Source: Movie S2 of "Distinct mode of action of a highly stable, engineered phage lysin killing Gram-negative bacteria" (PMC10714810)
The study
The authors examine how lysin 1D10 acts on the Gram-negative bacterium Acinetobacter baumannii. 1D10 is a fusion of four modules: the outer-membrane-permeabilizing peptide cecropin A, a short flexible linker, a cell wall-binding domain, and an enzymatic domain meant to degrade peptidoglycan. They compare it with cecropin A alone and with a version lacking the enzymatic domain, at high and low intracellular turgor pressure.

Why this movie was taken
It is one of two movies of 1D10 in dilute buffer (high turgor). A. baumannii RUH134 cells (strain from the methods) were washed in 20 mM HEPES buffer, mixed with 2 µM 1D10 immediately before the experiment, and placed on an agar pad made with the same buffer. Single-panel, label-free phase-contrast imaging; no fluorescent marker. The printed clock runs from 2 to 22 min over 42 frames (about 30 s apart, inferred); what its zero marks is not stated. Scale bar 5 µm.

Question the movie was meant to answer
Do the shape and phase-contrast appearance of the cells change during exposure to 1D10, and if so, when, how, and where on the cell?

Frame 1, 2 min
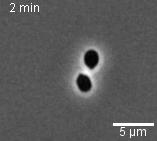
Two *Acinetobacter baumannii* cells, short plump coccobacilli about 2 µm long, still hold dense, protein-rich cytoplasm: both are uniformly phase-dark with smooth, sharp outlines, and contrast here reports mainly how much dry mass a cell retains. Their slightly tapered ends face each other across a narrow gap, so they are probably sisters from a recent division, though one frame cannot prove it.

A Gram-negative cell is held together by three layers: an outer membrane that shields it from large proteins, a thin peptidoglycan mesh that carries tension, and an inner membrane that retains solutes. In dilute HEPES the solute-rich cytoplasm draws water in, so turgor should press the inner membrane hard against the mesh.

1D10 tests this arrangement from outside. Its cecropin A module should open the outer membrane, letting the enzymatic domain reach and cut peptidoglycan; cecropin may also damage the inner membrane. A locally weakened wall would be expected to bulge or burst under turgor, whereas membrane leakage alone could drain contents and fade the cell without gross deformation.

Neither cell shows a bulge, gap or fading yet. 1D10 has already been added, so early binding or permeabilization may be under way, but phase contrast would not reveal it.

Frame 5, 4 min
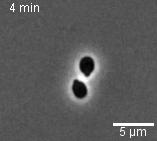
Both cells are starting to yield at one spot each, the poles that face one another. The tapered end of one cell draws out into a small blunt nipple, and its sister's becomes a sharper corner with a shallow dent beside it. The change builds gradually over the two minutes in both cells, while the rest of each outline keeps its shape.

The likely cause is that 1D10 has thinned the peptidoglycan there, so turgor pushes the envelope outward through the softened patch. If the cells are sisters, these are their newest poles, where the septal wall was recently built and split; such wall may be easier for the enzyme to reach or already weaker, but that is a guess. The tips protrude by only a few tenths of a micrometre at most, close to the resolution limit, so the tapering noted at 2 min could be normal pole shape or the first sign of this.

Both bodies remain strongly phase-dark, so neither cell has lost most of its contents; this is not yet lysis.

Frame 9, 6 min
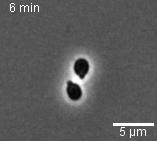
Both cells keep giving way at the same facing poles, and the weak spots are now turning into distinct bulges. The sharper corner on one sister becomes a small knob, set off from the body by a notch that deepens mainly after 5 min. The other cell's nipple narrows and extends slightly, giving the cell a teardrop outline. Because these shapes persist and grow, normal pole shape is now a less likely explanation for them.

Such slow, confined growth fits turgor pushing membrane through a patch of wall that 1D10 is still thinning, while intact peptidoglycan holds the rest of the cell in shape. A bulge of outer membrane alone remains possible, since phase contrast cannot show which layers surround it. The knob looks less dark than the body, but a thin structure would look paler even if filled with cytoplasm.

The teardrop-shaped cell is also beginning to lose density just inside the base of its nipple, where the cytoplasm turns faintly grey by 6 min; its centre and far half stay nearly black. Any escape of contents is small and local so far, and both bodies keep their size.

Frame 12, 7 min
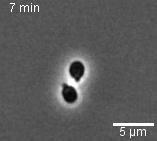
Both cells go on yielding slowly at their weakened facing poles. The teardrop-shaped cell gains faint shoulders at the base of its nipple, so the tip looks more like a separate protrusion on a rounder body. Its sister's knob extends by a little under a tenth of a micrometre and looks paler by 7 min, while the body behind it remains dark.

This slow pace suggests that the remaining envelope still bears the load. If a large hole had opened in the mesh, turgor would probably push the membrane out much faster. A collar of intact peptidoglycan around each patch could produce the narrow base, with 1D10 still cutting inside or at its edge.

The grey patch at the base of the teardrop-shaped cell's nipple persists and the cell's centre starts to lighten, while a fainter grey zone now lies just behind the sister's knob. Early loss or displacement of dense cytoplasm therefore begins next to each bulge. Neither body has swollen, and most of each cell is still dense, so they have not lysed.

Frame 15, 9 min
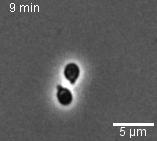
Both cells are losing the even density of their cytoplasm, and the loss now shows plainly behind the bulging poles. The teardrop-shaped cell, already grey at the base of its nipple, pales further there and now through its centre, leaving a dark rim around a greyer interior. Its sister's faint zone just behind the knob brightens into a pale crescent by 9 min, while the rest of its body stays dark.

A slow leak of solutes and protein could explain this, either through the strained membrane at the weakened pole or through cecropin-damaged inner membrane. The crescent could instead be fluid collecting where the cytoplasm has pulled back from the envelope. Light from the bright gap between the facing poles could exaggerate the paling, but it is unlikely to cause it alone: in the paper's other 1D10 movie, a cell with no close neighbour also pales first directly beneath its bulge.

The sister's knob lengthens slightly, but the bodies keep their size and outline, so most of the wall still holds. Any leak is slow: a burst would probably empty a cell abruptly.

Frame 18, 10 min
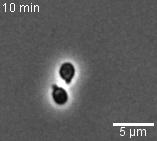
Both cells continue their slow decline without bursting. The teardrop-shaped cell fades further inside its dark rim, and the paling now reaches its far half, while its nipple becomes a small, dark knob with clearer shoulders by 10 min. This fits a gradual loss of soluble contents while most of the wall still holds the body in shape.

The sister's pale crescent brightens just behind its knob, and the rest of the body lightens only very slightly. That sharp contrast helps explain it: in *E. coli*, GFP diffuses through cytoplasm at 3 to 14 µm²/s [PMC3182251], fast enough to cross a micrometre in well under a second, so simple dilution near a leak should even out. More likely, a membrane separates a pocket of dilute fluid there, perhaps enlarged periplasm, or the remaining cytoplasm has condensed and no longer mixes freely. The second has a precedent: another cationic peptide, LL-37, immobilizes DNA and many ribosomes in *E. coli* once it crosses the inner membrane [PMC6338858]. Overlapping curved surfaces and the bright gap near the knob could still add an optical contribution.

The sister's knob has nearly stopped extending and has a greyer tip; neither body swells or collapses.

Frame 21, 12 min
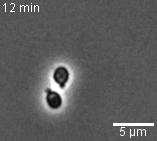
The teardrop-shaped cell goes on losing dense contents without bursting: its interior pales clearly, from end to end, while a dark rim and faint dark centre remain. Its body does not widen measurably, so dilution by swelling is unlikely and a slow leak of proteins and other solutes fits better. The body keeps its outline, so enough peptidoglycan probably remains to act as a shell.

That cell's knob becomes rounder and better set off by a narrow neck, yet stays dark. It may contain cytoplasm squeezed through a small opening in the wall, although the optics of such a small object make its density uncertain.

The sister's knob hardly lengthens, but by 12 min its tip is greyer and leans sideways, as expected of a soft membrane extension with little wall support. Its pale crescent brightens further, and the rest of its body, though still dark, has begun to lighten slightly. The sister is therefore losing material too, but lags its neighbour despite a similar polar weak spot.

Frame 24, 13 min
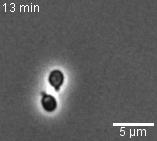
Both cells keep leaking through this minute rather than holding steady. The teardrop-shaped cell's interior lightens further, and the sister's main body also loses a little darkness around its still brighter pocket. Neither body swells or bursts, so the remaining wall still carries whatever pressure is left.

The teardrop-shaped cell's knob creeps outward until about 12.5 min. At 13 min the knob, the outline and the dark centre all soften together in the two cells, which points to a slight focus change rather than a retreat of the bulge or a sudden loss of the central material.

The sister's knob has barely advanced for several minutes. Its bulge may limit itself: each solute that leaks out lowers the osmotic pull on water, so turgor falls and pushes less on the weakened wall, even if 1D10 keeps cutting. Turgor is not measured here, and ions could escape from either cell with little change in contrast.

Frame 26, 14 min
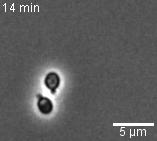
Both cells continue to lose density while their bodies hold their shape; the polar bulges do not measurably advance. The knobs and outlines stay soft through the first half minute and sharpen again at 14 min in both cells at once. The sharper, slightly longer knobs at 14 min are therefore best read as a return to focus, not as a new outward push.

The teardrop-shaped cell is paler inside its dark rim, and a small dark spot stands out at its centre as the focus returns. The spot could be condensed nucleoid or cytoplasm too bulky to leak out, or a diffraction effect in a small, emptying cell.

The sister's pocket is brighter again and the rest of its body is a shade greyer than a minute ago, so it is emptying as well. The two cells remain unequally depleted, and neither has burst.

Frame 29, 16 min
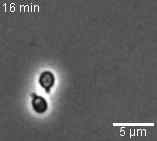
The sister, still the better-preserved cell, is now visibly following its neighbour. The dark part of its body, which has lightened slowly for several minutes, turns grey and uneven between 15 and 16 min, and a darker rim begins to separate from the interior, as it did earlier in the teardrop-shaped cell. Probably its inner membrane also lets proteins escape. The body centre reaches a given greyness about four to five minutes after its neighbour's, despite similar polar weak spots. A bulge therefore does not by itself set how fast a cell empties; the inner membranes may fail at different times or leak at different rates.

The pale pocket brightens behind the sister's knob, still distinct from the rest of the interior. The teardrop-shaped cell also goes on paling around its small dark centre, and its knob's tip looks a little greyer. Both bodies keep their size, so the remaining wall still holds and neither has burst.

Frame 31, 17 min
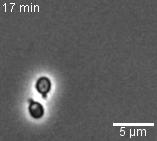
Both cells are leaking at once. The sister's greying persists and evens out over this minute, and by 17 min a dark rim frames a slightly paler interior. A steady trend over many frames, with sharp outlines, fits a real, slow leak better than a focus change. Its remaining cytoplasm is probably thinning throughout, as expected if proteins escape through a damaged inner membrane but can still mix inside the body.

The pale pocket stays brighter than the rest, though its edge toward the body looks softer. The barrier or condensed cytoplasm that kept it separate may be giving way, but the difference is close to the resolution limit. The pocket is now clearly brighter than the surrounding buffer, which dilution alone cannot produce, so halo light must add to it.

The teardrop-shaped cell has not reached a plateau: its interior pales further, and its dark centre remains, which fits material too bulky to leak out, although diffraction is still possible. Neither knob grows and neither body swells, so the remaining wall still holds both cells in shape.

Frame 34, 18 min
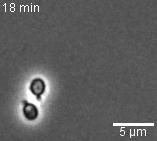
The sister keeps losing dense contents: its greying continues gradually, and by 18 min a distinct dark rim surrounds a patchy interior, as in its neighbour earlier. Its pale pocket is still visible but contrasts less with the body, mostly because the cytoplasm beside it has lightened. This fits a leak now thinning the main compartment toward the pocket's density, and it need not mean that the barrier between them has broken. The remaining patches may be condensed cytoplasm or nucleoid, though they are close to the resolution limit.

The teardrop-shaped cell also fades further around its faint dark centre. Its interior is now paler than the surrounding buffer, as halo light makes small emptied cells look, so brightness no longer measures how much material is left. No second bulge appears on its flank: the wall visibly gives way only at the pole.

Neither knob clearly grows and both bodies keep their size, so both cells are emptying slowly inside walls that still hold their shape.

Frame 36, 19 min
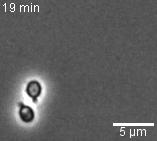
The sister goes on losing dense contents, and the boundary of its pale pocket keeps shifting inward and blurring. The pocket looks wider by 19 min and grades into the grey interior, while the darkest material lies toward the opposite pole and along the rim. The pocket may be expanding as the remaining cytoplasm retreats from the damaged pole, or its barrier may be failing. Free mixing would erase such a gradient almost at once, so some of the remaining material is probably condensed or held in place, although halo light and blur at this scale could exaggerate the gradient.

The teardrop-shaped cell also becomes paler, still with a faint dark centre, so its loss continues. Its flank stays smooth, without a second bulge.

Neither knob changes beyond flicker, and neither body swells or bursts.

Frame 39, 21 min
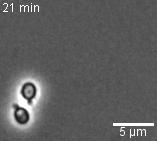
The sister keeps losing dense contents gradually, and its interior now looks more like its emptied neighbour's. Between 19 and 21 min, the dark material toward its far pole lightens to patchy grey inside a clear dark rim, as expected if the leak is now depleting the cytoplasm farthest from the knob. The pale pocket remains brightest, and its brightest part and inner edge shift slightly farther toward the cell centre, continuing the slow spread seen before. That fits dense material being lost or drawn back progressively from the damaged pole. The grey patches that remain may be condensed cytoplasm or nucleoid, retained longer than soluble protein.

The teardrop-shaped cell pales further. Its dark spot remains near the middle of the interior with little change in contrast; bulky retained material could explain that, but so could diffraction in a nearly round, emptied cell.

The sister's knob does not lengthen, the teardrop-shaped cell's knob extends by only a few hundredths of a micrometre at most, and both bodies keep their outlines. Enough wall therefore still holds each cell's shape while its contents escape.

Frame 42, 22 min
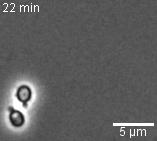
Both cells are still paling when the movie ends, the sister less completely emptied than its neighbour. Her far half turns a little greyer and more even by 22 min inside a dark rim, while the pale pocket still marks the side near the knob. The teardrop-shaped cell also becomes slightly paler around its faint centre, although its interior is already brighter than the buffer, so contrast no longer tells how much remains. Neither knob grows beyond flicker.

Over the whole movie, both cells first bulged at their facing poles, then lost density over many minutes, starting just behind the bulges, with the sister's main body lagging by four to five minutes; neither burst. Probably 1D10 weakens the wall locally and the inner membrane leaks, so turgor dissipates before the remaining wall tears. This movie alone cannot separate the enzymatic domain's cutting from cecropin's membrane damage. In the paper's movies of cecropin A alone and of the enzyme-free version in the same buffer, cells fade without forming such knobs, which links the bulges to the enzymatic domain and the fading to the membrane-active part.

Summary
*A. baumannii* cells hold their shape because a peptidoglycan mesh resists the turgor pressing the inner membrane outward, while the membranes keep solutes and proteins inside. At 2 min both cells were dense and smooth. By 4 min both were yielding at their facing poles, and by 6–9 min these sites had become knobs, probably envelope pushed through wall weakened by 1D10. Paling began right behind the bulges: in one cell at about 6 min, spreading through its body from 7–9 min, and in its sister as a faint zone at 6–7 min that became a pale pocket by 9 min. The sister's main body greyed gradually from about 10 min and plainly by 16 min, four to five minutes behind its neighbour. Both cells were still paling at 22 min, yet neither had burst and body width stayed the same within a few percent. Probably contents leaked slowly through damaged inner membrane, lowering turgor while the remaining wall kept the body in shape.

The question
Yes, for these two cells: both shape and phase appearance changed. Shape changed first and locally, with one bulge at each facing pole between 2 and 6 min. The sister's knob grew mostly before 9–10 min; the other crept outward slowly throughout, and both ended roughly half a micrometre long. Phase darkness faded gradually and without a jump, from the bulging pole toward the far pole. The rim stayed the darkest part but lightened from near black to dark grey. The movie answers when, how and where clearly, with limits: two cells, near-black interiors that could hide the first losses, and late interiors brighter than the buffer, so halo light contributes and brightness cannot be read as mass. A brief softening at 13–14 min was focus. The mechanism needs the paper's other movies in dilute buffer: cells fade with cecropin A alone or the enzyme-free version but form no such knobs, whereas all four cells followed in the other 1D10 movie do. This points to the enzymatic domain for the bulges and to the membrane-active part for the fading.

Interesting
First, both cells bulged at facing poles, which would be new poles if they are sisters. In the other 1D10 movie, the bulges sit within about 0.2 µm of midcell or at the constriction. *A. baumannii* builds septal wall at midcell [PMC9765026], so 1D10 may open wall preferentially where it is being built or split. The location is well supported; whether that wall is weaker or more accessible is a guess. Fluorescent D-amino acid pulse-chase plus labelled 1D10 would test it.

Second, the cells bulged almost together but emptied four to five minutes apart. Wall failure and inner-membrane failure may be separate steps, with chance or cell state setting the second. I am fairly sure of the delay, less of its meaning. Cytoplasmic GFP, a membrane-potential dye and propidium iodide could time each step.

Third, a pale pocket behind the sister's knob persisted from 9 to 22 min and spread inward by about a quarter of a micrometre, beside denser material that free mixing should erase. It may be enlarged periplasm, or space left by retracted cytoplasm that the cationic peptide has stiffened, as LL-37 does in *E. coli* [PMC6338858]. Its place beneath a bulge recurs in an isolated cell of the other 1D10 movie, so I trust the location; its brightness is partly optical. Periplasmic and cytoplasmic fluorescent proteins, or cryo-electron tomography, would distinguish these.

